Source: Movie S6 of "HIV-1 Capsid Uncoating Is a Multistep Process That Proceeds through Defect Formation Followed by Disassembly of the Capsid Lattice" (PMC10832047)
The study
The authors label the HIV-1 capsid protein (CA) directly with a small dye, add a second, fluid-phase marker inside the viral core, and follow single cores in living cells by 3D time-lapse confocal microscopy.

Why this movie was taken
To look at cores in a macrophage model, after work in GHOST cells. THP-1 cells differentiated with PMA were infected with VSV-G pseudotyped HIV-1 carrying both labels: CA* (CA tagged with SiR-tetrazine, reports capsid protein) and iYFP (trapped inside the core, reports whether the capsid shell is closed). Hoechst 33342 marks nuclei (blue). The channel colours are not stated; probably red is CA* and green is iYFP. One panel; a red arrowhead marks a spot in the first frame. Frames are about 12 min apart; the clock runs from 07:05 to 17:15, apparently hours:minutes after infection. No scale bar is visible in the frames supplied.

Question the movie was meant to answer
What happens over time to each of the two labels of a single core in the nucleus of a macrophage-like cell?

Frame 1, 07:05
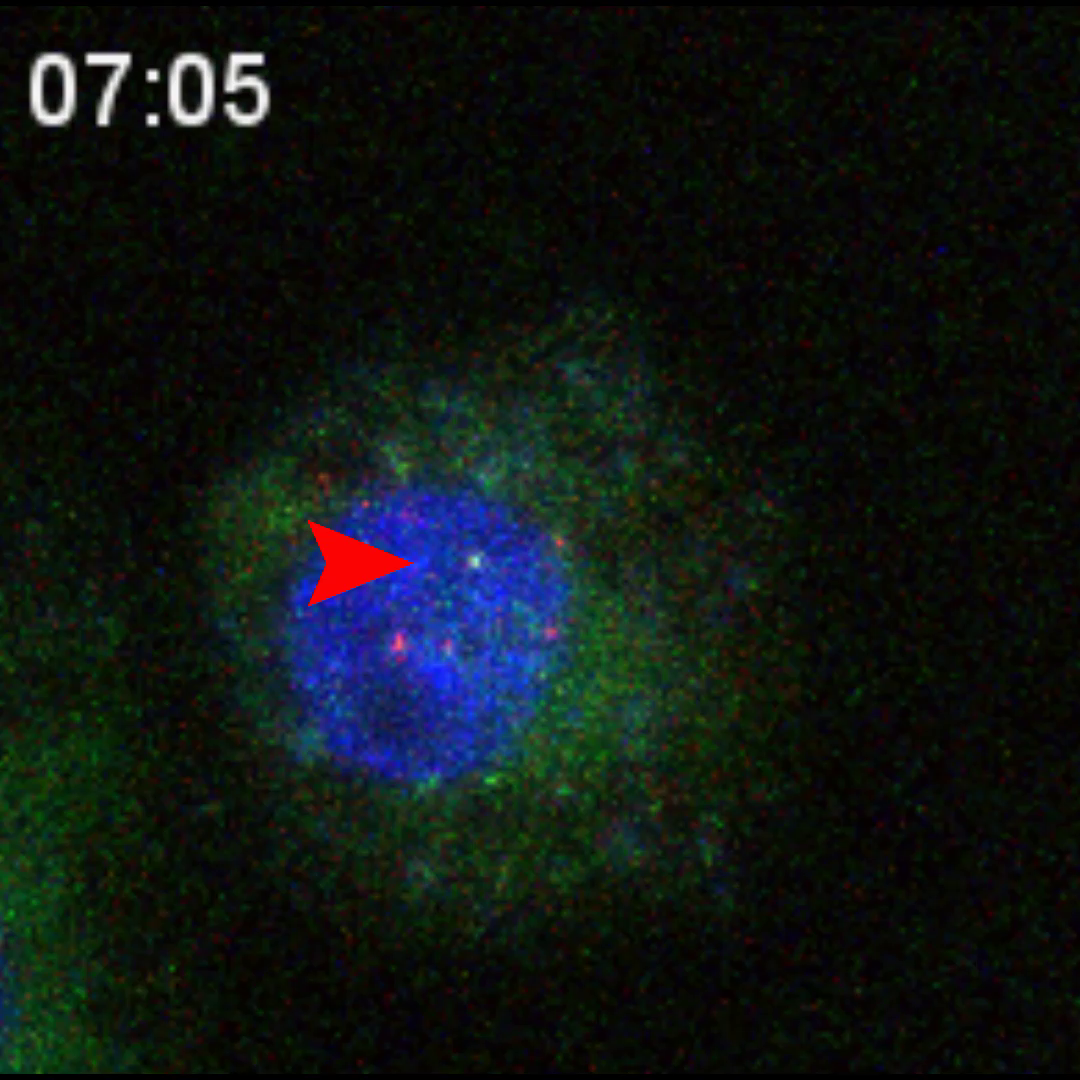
The HIV-1 core is a closed shell of capsid protein (CA) around the viral RNA and enzymes, and in this macrophage-like cell at least one core seems to have reached the nucleus with that shell still closed. The spot ahead of the arrowhead carries both iYFP and CA* strongly, within the Hoechst-stained chromatin; the two labels are assigned here as in the authors' GHOST-cell movies, where CA* outlasts iYFP. Because iYFP is a free protein held in only by the shell, its presence implies no hole large enough to let it out. A projection could place a core lying above or below the nucleus here, so the position is likely but not proven.

Other work indicates that cores can pass nuclear pores intact or nearly so, helped by CPSF6, and finish reverse transcription in the nucleus before uncoating. PMA-treated THP-1 cells do not divide, so cores must use the pores. The two labels can separate opening of the shell (iYFP lost, CA* kept) from its disassembly (CA* lost).

Several other spots over the nucleus and at its rim show iYFP with little or no CA*. They are not opened cores, which would show the reverse. They may be virus that has not yet fused and still holds all its iYFP, most of which other work finds is released at fusion (PMC3739801), or closed cores with too little CA* to see. The Hoechst-poor area is probably a nucleolus. The diffuse cytoplasmic signal is mainly in the CA* channel, so it is probably dye background rather than released iYFP.

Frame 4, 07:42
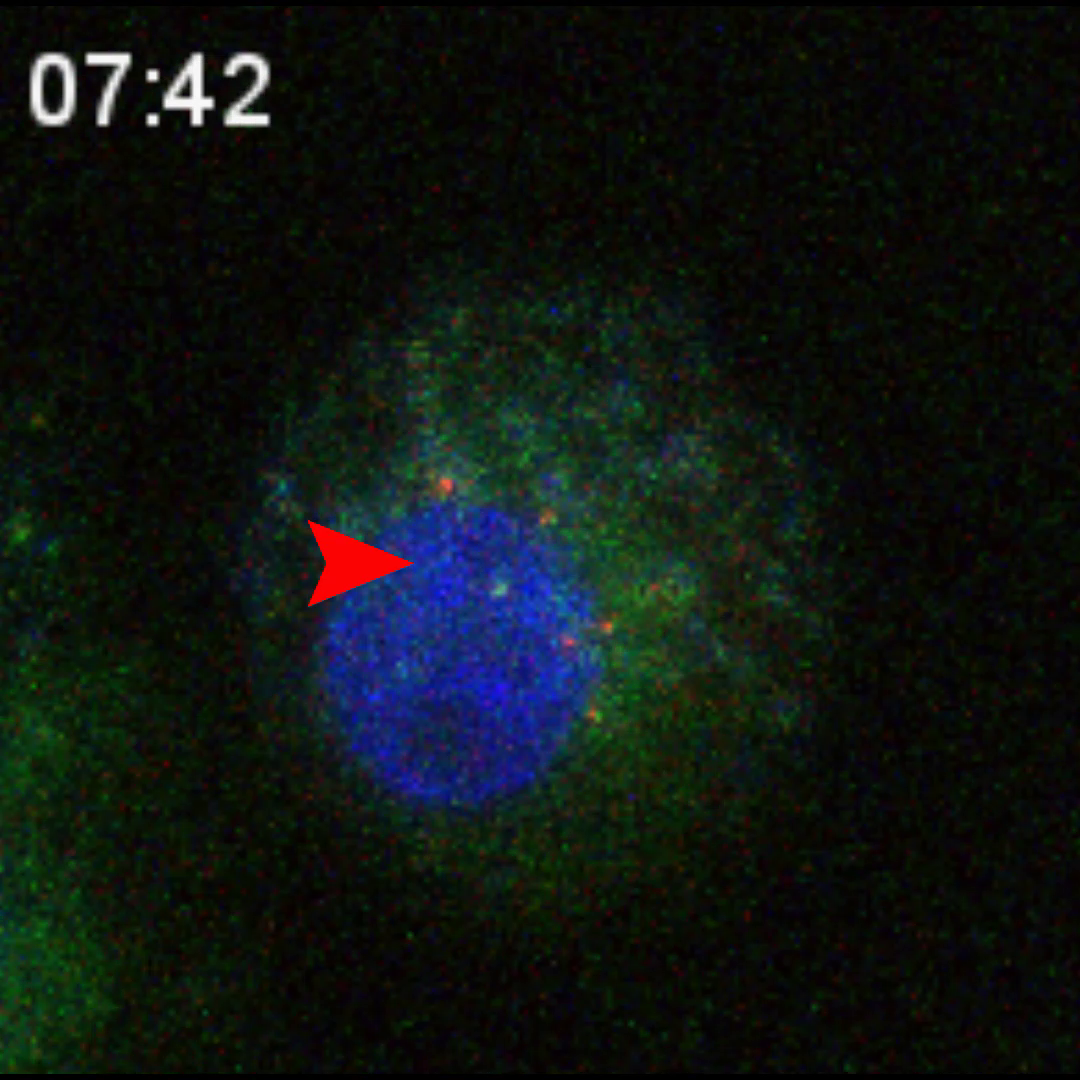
The marked core stays closed and appears held within the nucleus. Its iYFP spot persists for 37 minutes, so its shell has not opened enough to empty it. Both labels are dimmer than at 07:05 (iYFP by about 40%, CA* by about 25%), and since both fall, noise or focus is likelier than a leak. As the nucleus shifts within the cell, the core goes with it and keeps roughly the same place relative to the nuclear outline and the Hoechst-poor area. This strengthens the case for a nuclear location; chromatin or a CPSF6-rich nuclear speckle may be holding it, though neither tether is labelled.

The iYFP-rich spots are far less settled: those lying over the nucleus at 07:05 are no longer there, and others now sit at its rim or in the cytoplasm. Some may be cytoplasmic particles passing above or below the nucleus, perhaps unfused virus in endosomes after VSV-G-mediated uptake. They cannot be matched reliably between frames, so a missing spot is not evidence that a particle has lost its iYFP.

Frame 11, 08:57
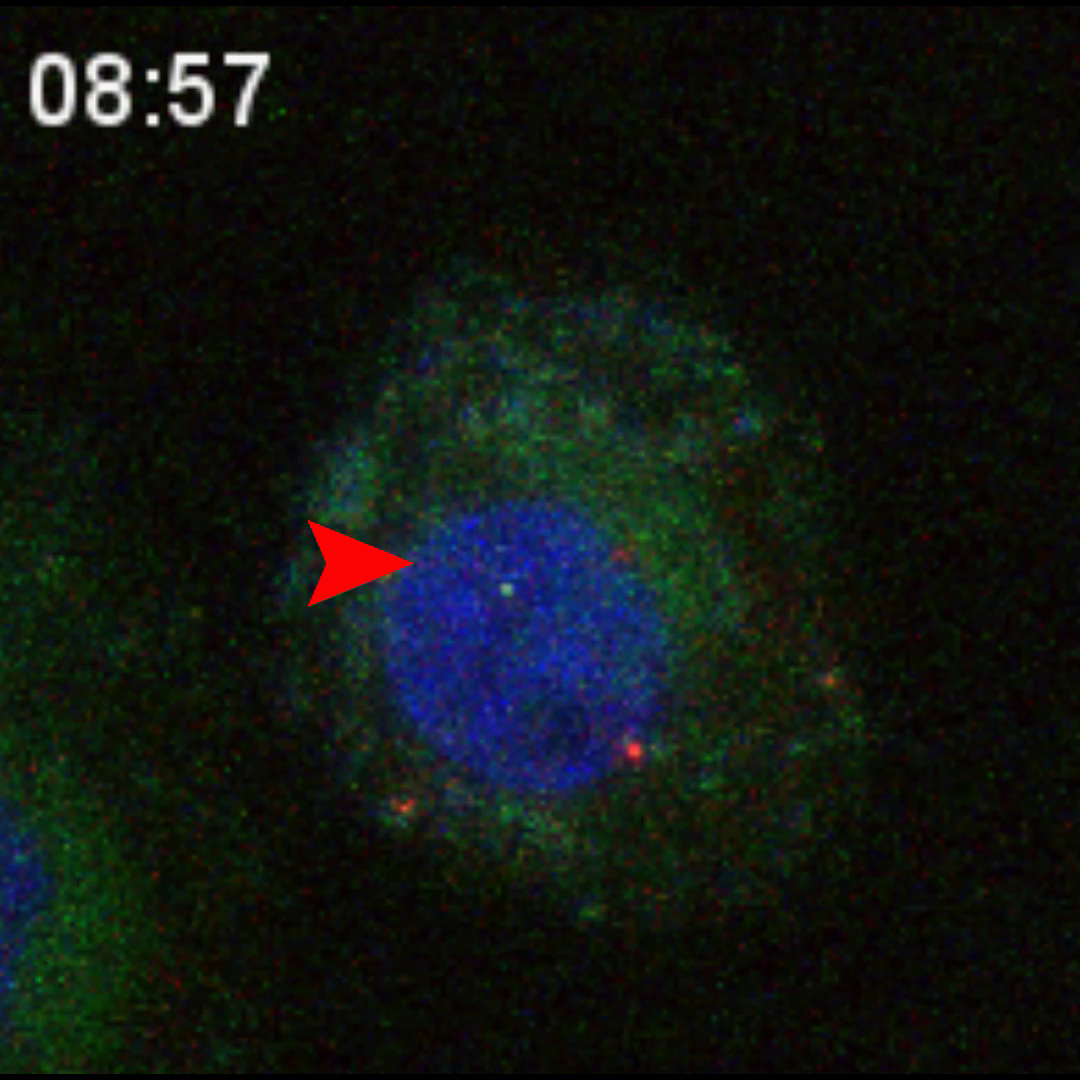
The marked core still has a closed shell and now looks physically anchored inside the nucleus. Between 07:42 and 08:57 the nucleus appears to rotate within the cell, about 40° one way by 08:07, then further back the other way. The core and the Hoechst-poor, probable nucleolus turn together and stay on nearly opposite sides of the nuclear centre. A particle above or below the nucleus would be unlikely to follow both turns, so this is the best evidence yet for a nuclear location. The tether is probably chromatin or a CPSF6-rich compartment; cytoskeletal pulling on the envelope may drive the rotation.

Its iYFP returns to the 07:05 level at 08:19 and 08:44, so the dimming at 07:42 was probably noise or focus, not leakage. At 08:57, 112 minutes after the first frame, iYFP is modest again but clearly present beside strong CA*.

The iYFP-rich particles keep changing position around the nucleus, and one appears over the chromatin only at 08:44. This suits particles moving through the cytoplasm more than anchored nuclear cores.

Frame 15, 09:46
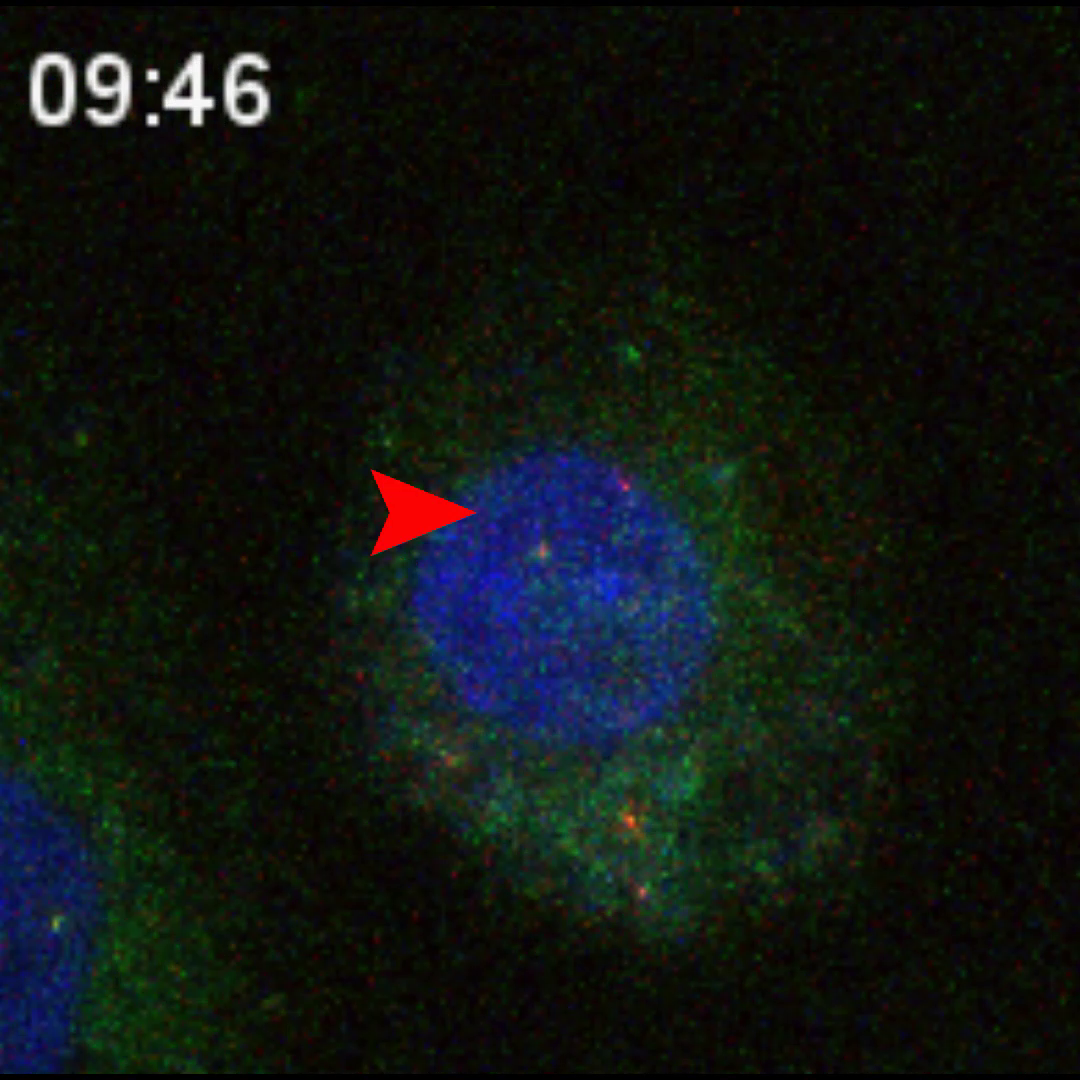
The marked core still has both labels and stays inside the nucleus with its shell closed. Both labels are at their brightest of this stretch at 09:09. By 09:46 iYFP has eased only slightly, to well within its earlier range, while CA* has fallen to about half. A leak would do the opposite, emptying iYFP and leaving CA*, so nothing here suggests opening. Disassembly of the lattice with iYFP still held inside makes little sense, so the CA* dip is probably focus or noise.

The core keeps roughly its place within the nucleus, consistent with tethering. The probable nucleolus fades from view after 09:09, probably through nuclear tilt or a focus change, so rotation can no longer test this.

A nucleus in the neighbouring cell also holds a spot with both labels, possibly a second closed core. Most iYFP-rich particles remain mobile, but one or more recur near the same stretch of nuclear rim, perhaps docked at the envelope or held just outside it.

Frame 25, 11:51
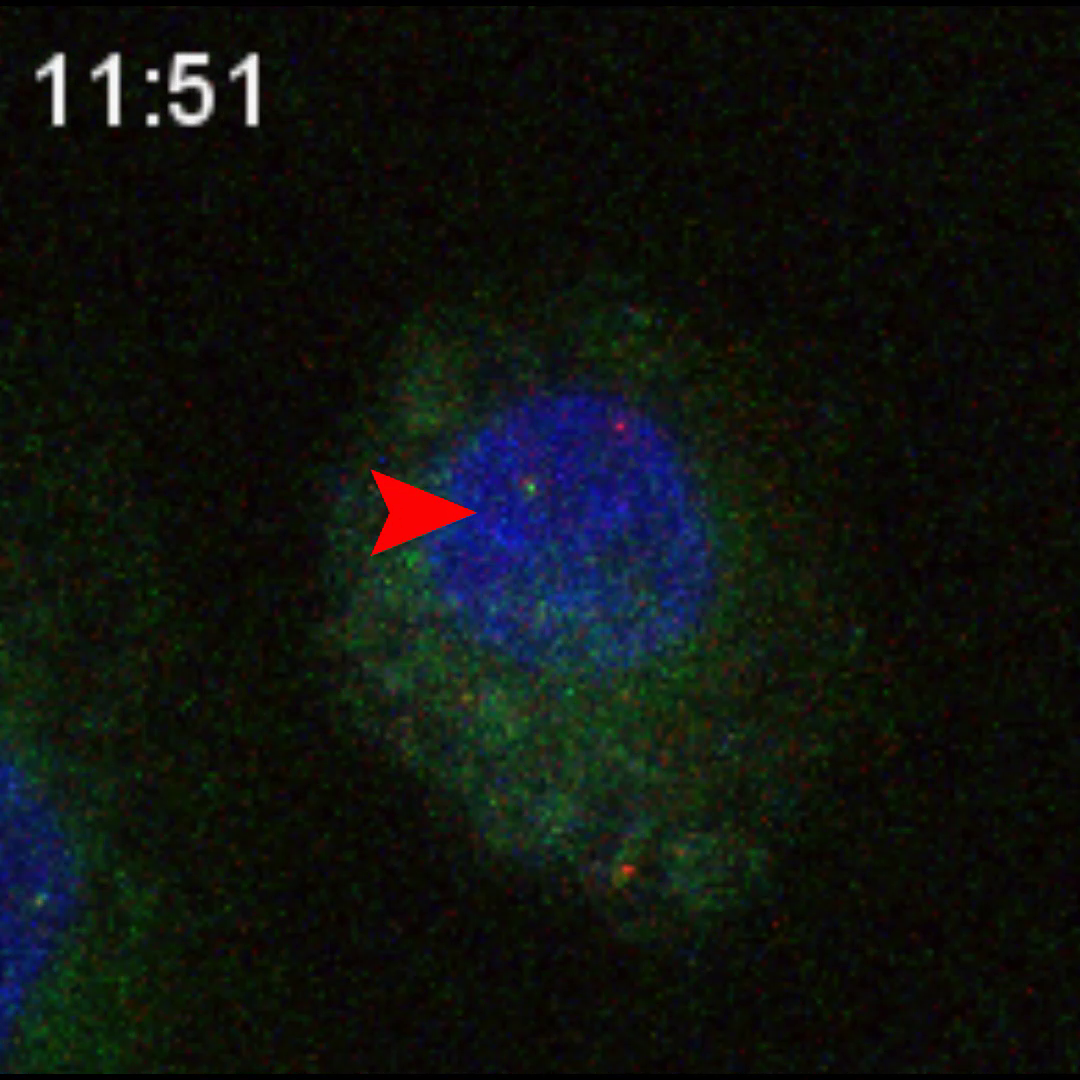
The marked core is still closed and held inside the nucleus. Its iYFP spot dims at 09:59 and 11:01 and recovers each time, and CA*, weak until 10:11, is strong again by 10:24. A burst shell would be unlikely to refill, so these swings are probably fluctuation in detection. At 11:51, 4 h 46 min after the first frame, iYFP is about half its 10:24 level and sits slightly offset from CA*; movement between channel exposures could do this, and a dip of this size has recovered before.

A second, iYFP-rich particle at the nuclear rim, with no visible CA*, now looks attached to the nucleus too. It swings around the marked core by roughly 40° by 10:24 and back by 10:49, yet their separation hardly changes, as expected if both ride on one rotating nucleus. It is probably held at the envelope or just inside it. By 11:51 it lies within the chromatin outline, but nuclear tilt could produce that without import. An opened core would have lost its iYFP, so this may be a closed core with too little CA* to see, or unfused virus in an endosome pressed against the nucleus.

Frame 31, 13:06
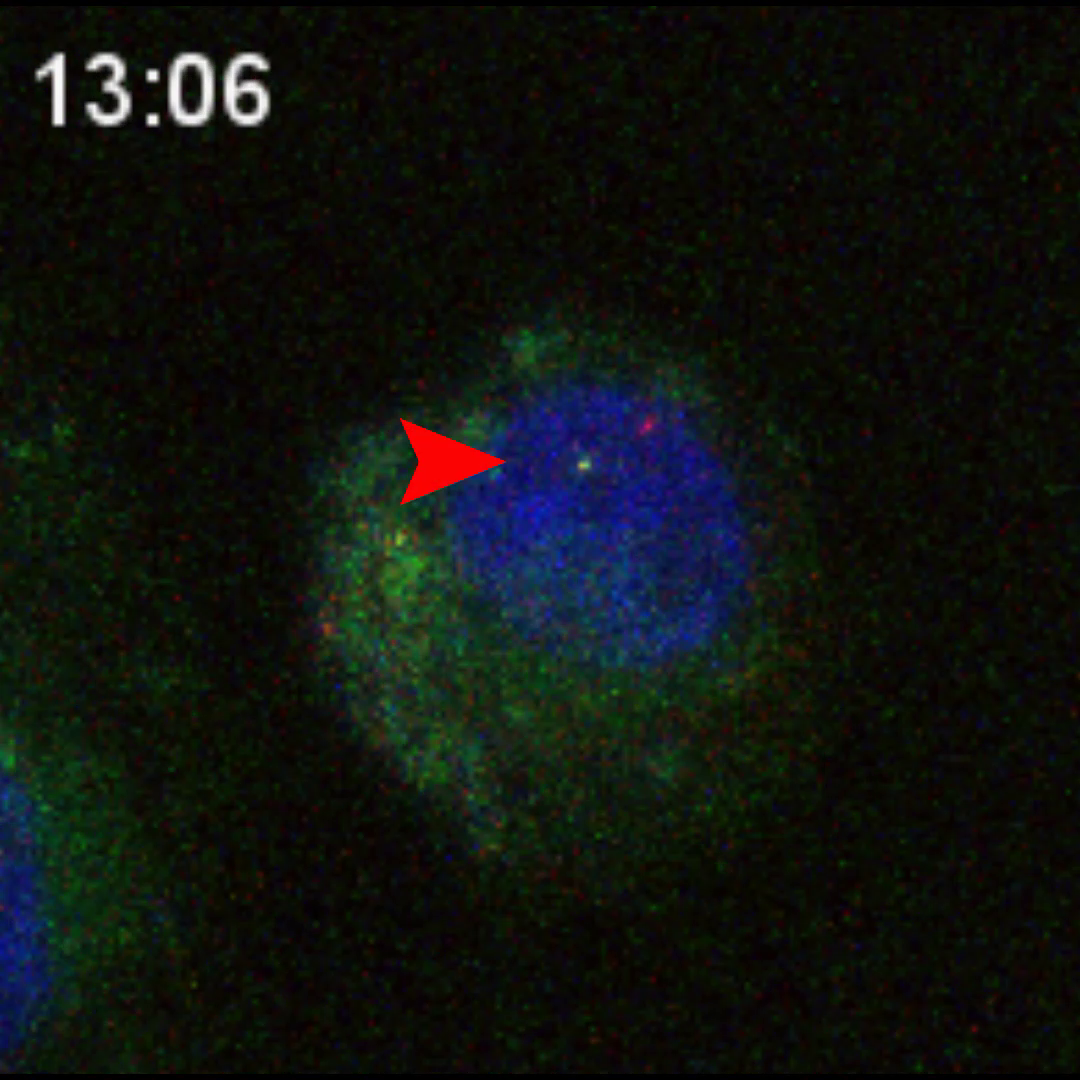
The marked core stays closed and bound within the nucleus. Its compact spot keeps iYFP and CA* together in every frame, now six hours after the first. iYFP dips once more at 12:41 but is strong again at 13:06, and its offset from CA* seen at 11:51 is gone, so that was probably movement between exposures.

The nucleus turns roughly 35° one way by 12:28, then swings back, mostly in the last 12 minutes. The core circles with it at a fairly steady distance from the nuclear centre, and in that final swing the iYFP-rich particle turns with it, which supports both being attached to the nucleus. However, their apparent separation, which I called nearly constant, shrinks by about a third by 12:53. Nuclear tilt or slow movement in chromatin could explain this; the particle still lies near the rim, with no visible CA*.

The granular cytoplasm shifts around the nucleus and the cytoplasmic iYFP-rich particles relocate with it, as endosomes probably would. The neighbour's double-labelled spot is no longer seen, but its nucleus is partly out of view.

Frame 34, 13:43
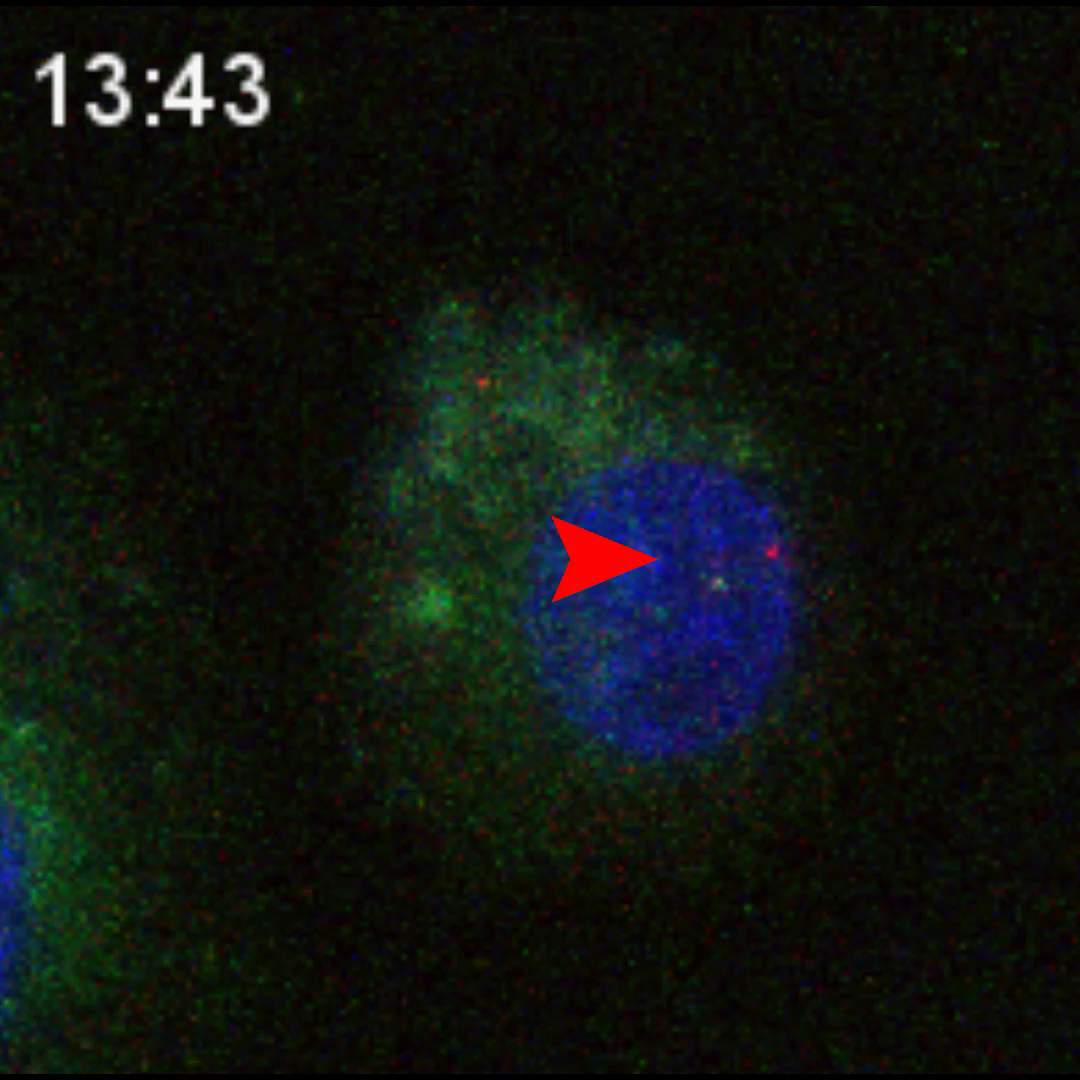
The marked core still holds its closed shell 6 h 38 min after the first frame, while the nucleus around it probably rolls as well as turns. iYFP and CA* stay together in one compact spot. iYFP holds nearly level from 13:18 to 13:43, about a quarter below 13:06, and CA* is about a third lower; both are within their usual fluctuation, so this is not evidence of leakage.

Mostly after 13:18, the core and the iYFP-rich particle shift across the nucleus in the same direction, with little change in their spacing or alignment. A flat rotation would have turned the line between them, so nuclear roll fits better, although both particles sliding over the nucleus cannot be excluded. The iYFP-rich particle ends at the rim, which weakens the earlier hint of import and favours attachment at or just inside the envelope.

The granular cytoplasm also redistributes around the nucleus, suggesting that cytoskeletal forces reposition both as the cell changes shape.

